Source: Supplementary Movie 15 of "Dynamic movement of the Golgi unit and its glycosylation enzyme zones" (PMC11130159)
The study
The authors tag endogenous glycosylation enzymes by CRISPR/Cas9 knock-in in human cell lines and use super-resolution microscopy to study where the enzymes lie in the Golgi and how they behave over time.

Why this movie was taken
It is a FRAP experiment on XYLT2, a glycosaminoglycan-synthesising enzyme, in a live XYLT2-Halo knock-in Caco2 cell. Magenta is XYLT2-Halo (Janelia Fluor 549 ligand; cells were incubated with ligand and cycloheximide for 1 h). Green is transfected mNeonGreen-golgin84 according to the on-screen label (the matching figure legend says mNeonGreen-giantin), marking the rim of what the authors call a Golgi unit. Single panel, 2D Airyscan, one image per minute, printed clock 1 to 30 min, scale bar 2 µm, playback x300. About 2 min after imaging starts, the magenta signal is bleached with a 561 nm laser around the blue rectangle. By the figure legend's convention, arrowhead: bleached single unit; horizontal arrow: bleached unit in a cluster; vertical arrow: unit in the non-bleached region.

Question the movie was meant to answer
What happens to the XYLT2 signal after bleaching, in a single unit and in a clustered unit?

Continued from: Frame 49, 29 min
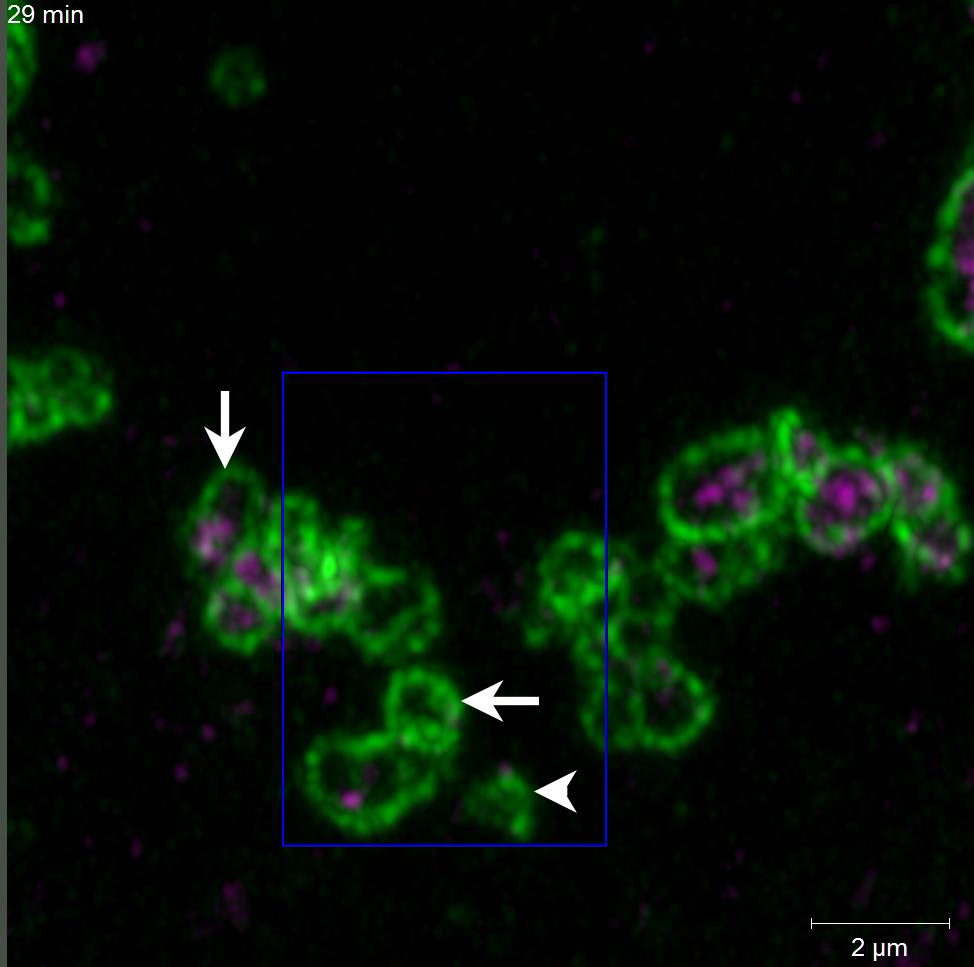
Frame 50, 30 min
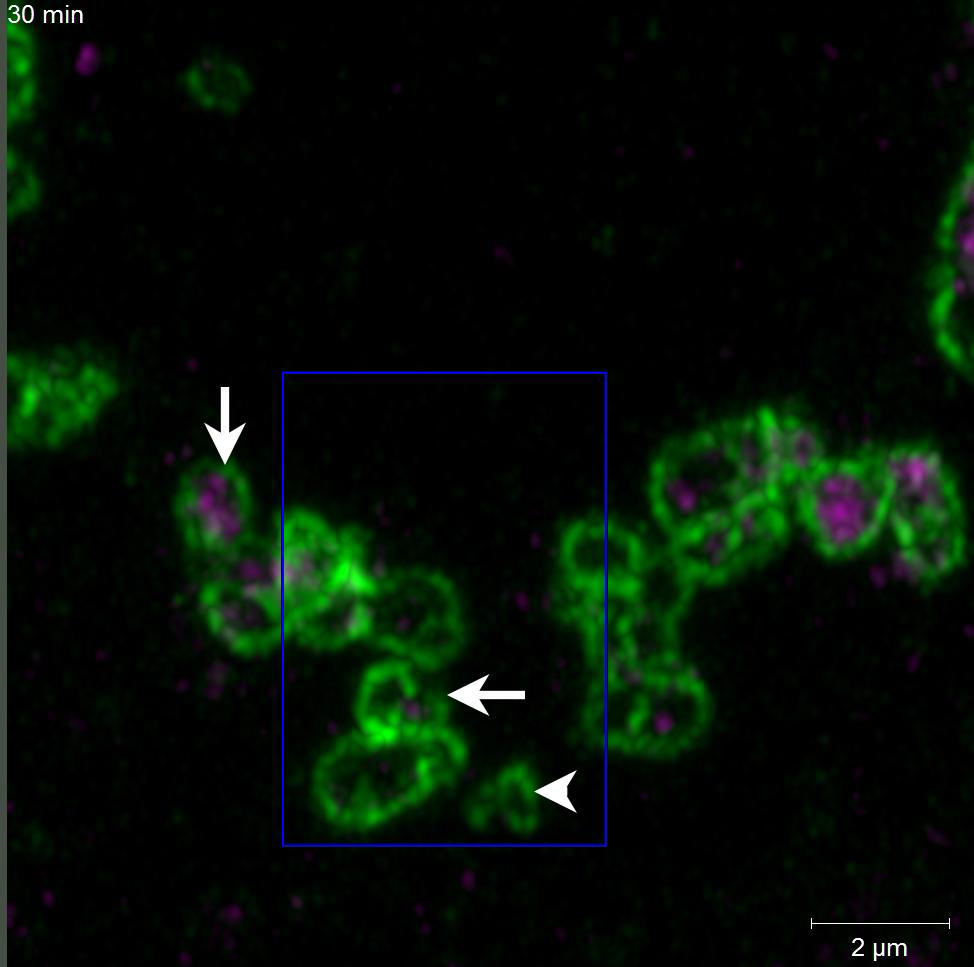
XYLT2 has still not refilled the bleached Golgi about 28 min after the bleach, so most enzyme molecules appear to stay in their own units. The isolated arrowhead unit ends without clear enzyme: its 29-min speck is gone, and its golgin now outlines small, irregular loops, through remodelling or a tilted view. The horizontal-arrow unit has an open, horseshoe-like rim with one small XYLT2 patch near the gap. The larger ring below it loses its compact spot within the minute, as expected of a mobile carrier or a domain leaving the plane, while the curved unit beside the right-hand cluster still holds a distinct XYLT2 spot.

The unbleached vertical-arrow unit still has a clear XYLT2 core, so dye loss from imaging cannot by itself explain the dark units. That loss is nevertheless large: the signal of the left cluster has fallen to about a third of its level just after the bleach, so late recovery is best judged against it. On that scale the horizontal-arrow unit stands at about 0.3 of the cluster, and the arrowhead unit near zero. Clustering therefore seems to permit limited, intermittent exchange, probably by carriers or brief connections. Contact does not guarantee it, since the large bleached unit stayed nearly empty while touching its neighbours.

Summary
In this Caco2 cell, the Golgi consists of mobile units, each with a golgin rim around an XYLT2-containing core. Before the bleach (1 min), both the isolated and the clustered units hold the enzyme. By 2 to 3 min, bleached cores are dark but their rims persist, so the dye is lost and the membranes remain. With cycloheximide given, any return should come mainly from enzyme already labelled elsewhere.

The clustered unit stays joined to unbleached neighbours until about 8 min. Its XYLT2 rises to about 40% of the left cluster's average at 6 min, with enzyme strung along the connection, and peaks near 70% at 10 min. It stays patchy until about 17 min, vanishes by 18 min, and reappears intermittently to 30 min. The bleached units it leans on gain slowly, to about a fifth by 18 to 24 min, and a curved unit linked to the right-hand cluster peaks at about half at 18 to 19 min. The isolated unit stays empty apart from brief specks, clearest at 22 min. Meanwhile units touch, separate and reshape, yet steep XYLT2 differences survive between neighbours. Most enzyme therefore seems to remain in its unit, with limited exchange in clusters, probably through carriers or short-lived connections.

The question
XYLT2 does not return durably to the isolated unit: it is dark at 3 and 13 min, holds faint specks at 22 min, and has no clear enzyme at 30 min. The clustered unit recovers partly and unsteadily: highest at 10 min, nearly empty at 18 and 22 min, and with a small patch near its gap at 30 min. Imaging also dims the unbleached left cluster to about a third by 30 min, which hides late gains, but the vertical-arrow unit still holds XYLT2, so dye loss alone cannot explain the dark units.

The movie answers partly. Poor recovery in the single unit is clear. Better recovery in clusters is supported by the marked unit, its bleached neighbours and the linked curved unit, but not by the large bleached unit; it rests on one cell, one isolated unit and one plane, and the route is unresolved.

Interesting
First, contact does not equalise enzyme: the large bleached unit stays nearly empty while linked to XYLT2-bearing neighbours (13, 22 min). Rims may adhere without continuous membrane, or something may hold the enzyme back; in HeLa cells, losing giantin raised the relative diffusion rate of another Golgi enzyme 2.3-fold (PMC6732663), so rim golgins can limit lateral exchange. The difference is fairly certain, its cause is not. Photoactivating XYLT2 in one unit, then correlative electron tomography, would test this.

Second, a large golgin-rimmed unit at the left edge at 22 min carries little XYLT2 despite lying far from the bleach region. Units may differ in enzyme content, or the plane may cut an XYLT2-poor level; dye loss could contribute. I have low confidence. Volume imaging of unbleached cells with cis, medial and trans markers would tell.

Third, two bleached units below the horizontal arrow look like one larger ring by 30 min, after an internal partition seen at 24 to 25 min disappears. This could be fusion, implying that units are not permanent, or rotation. I am unsure. Fast volumetric imaging with differently photoconverted units would separate these.

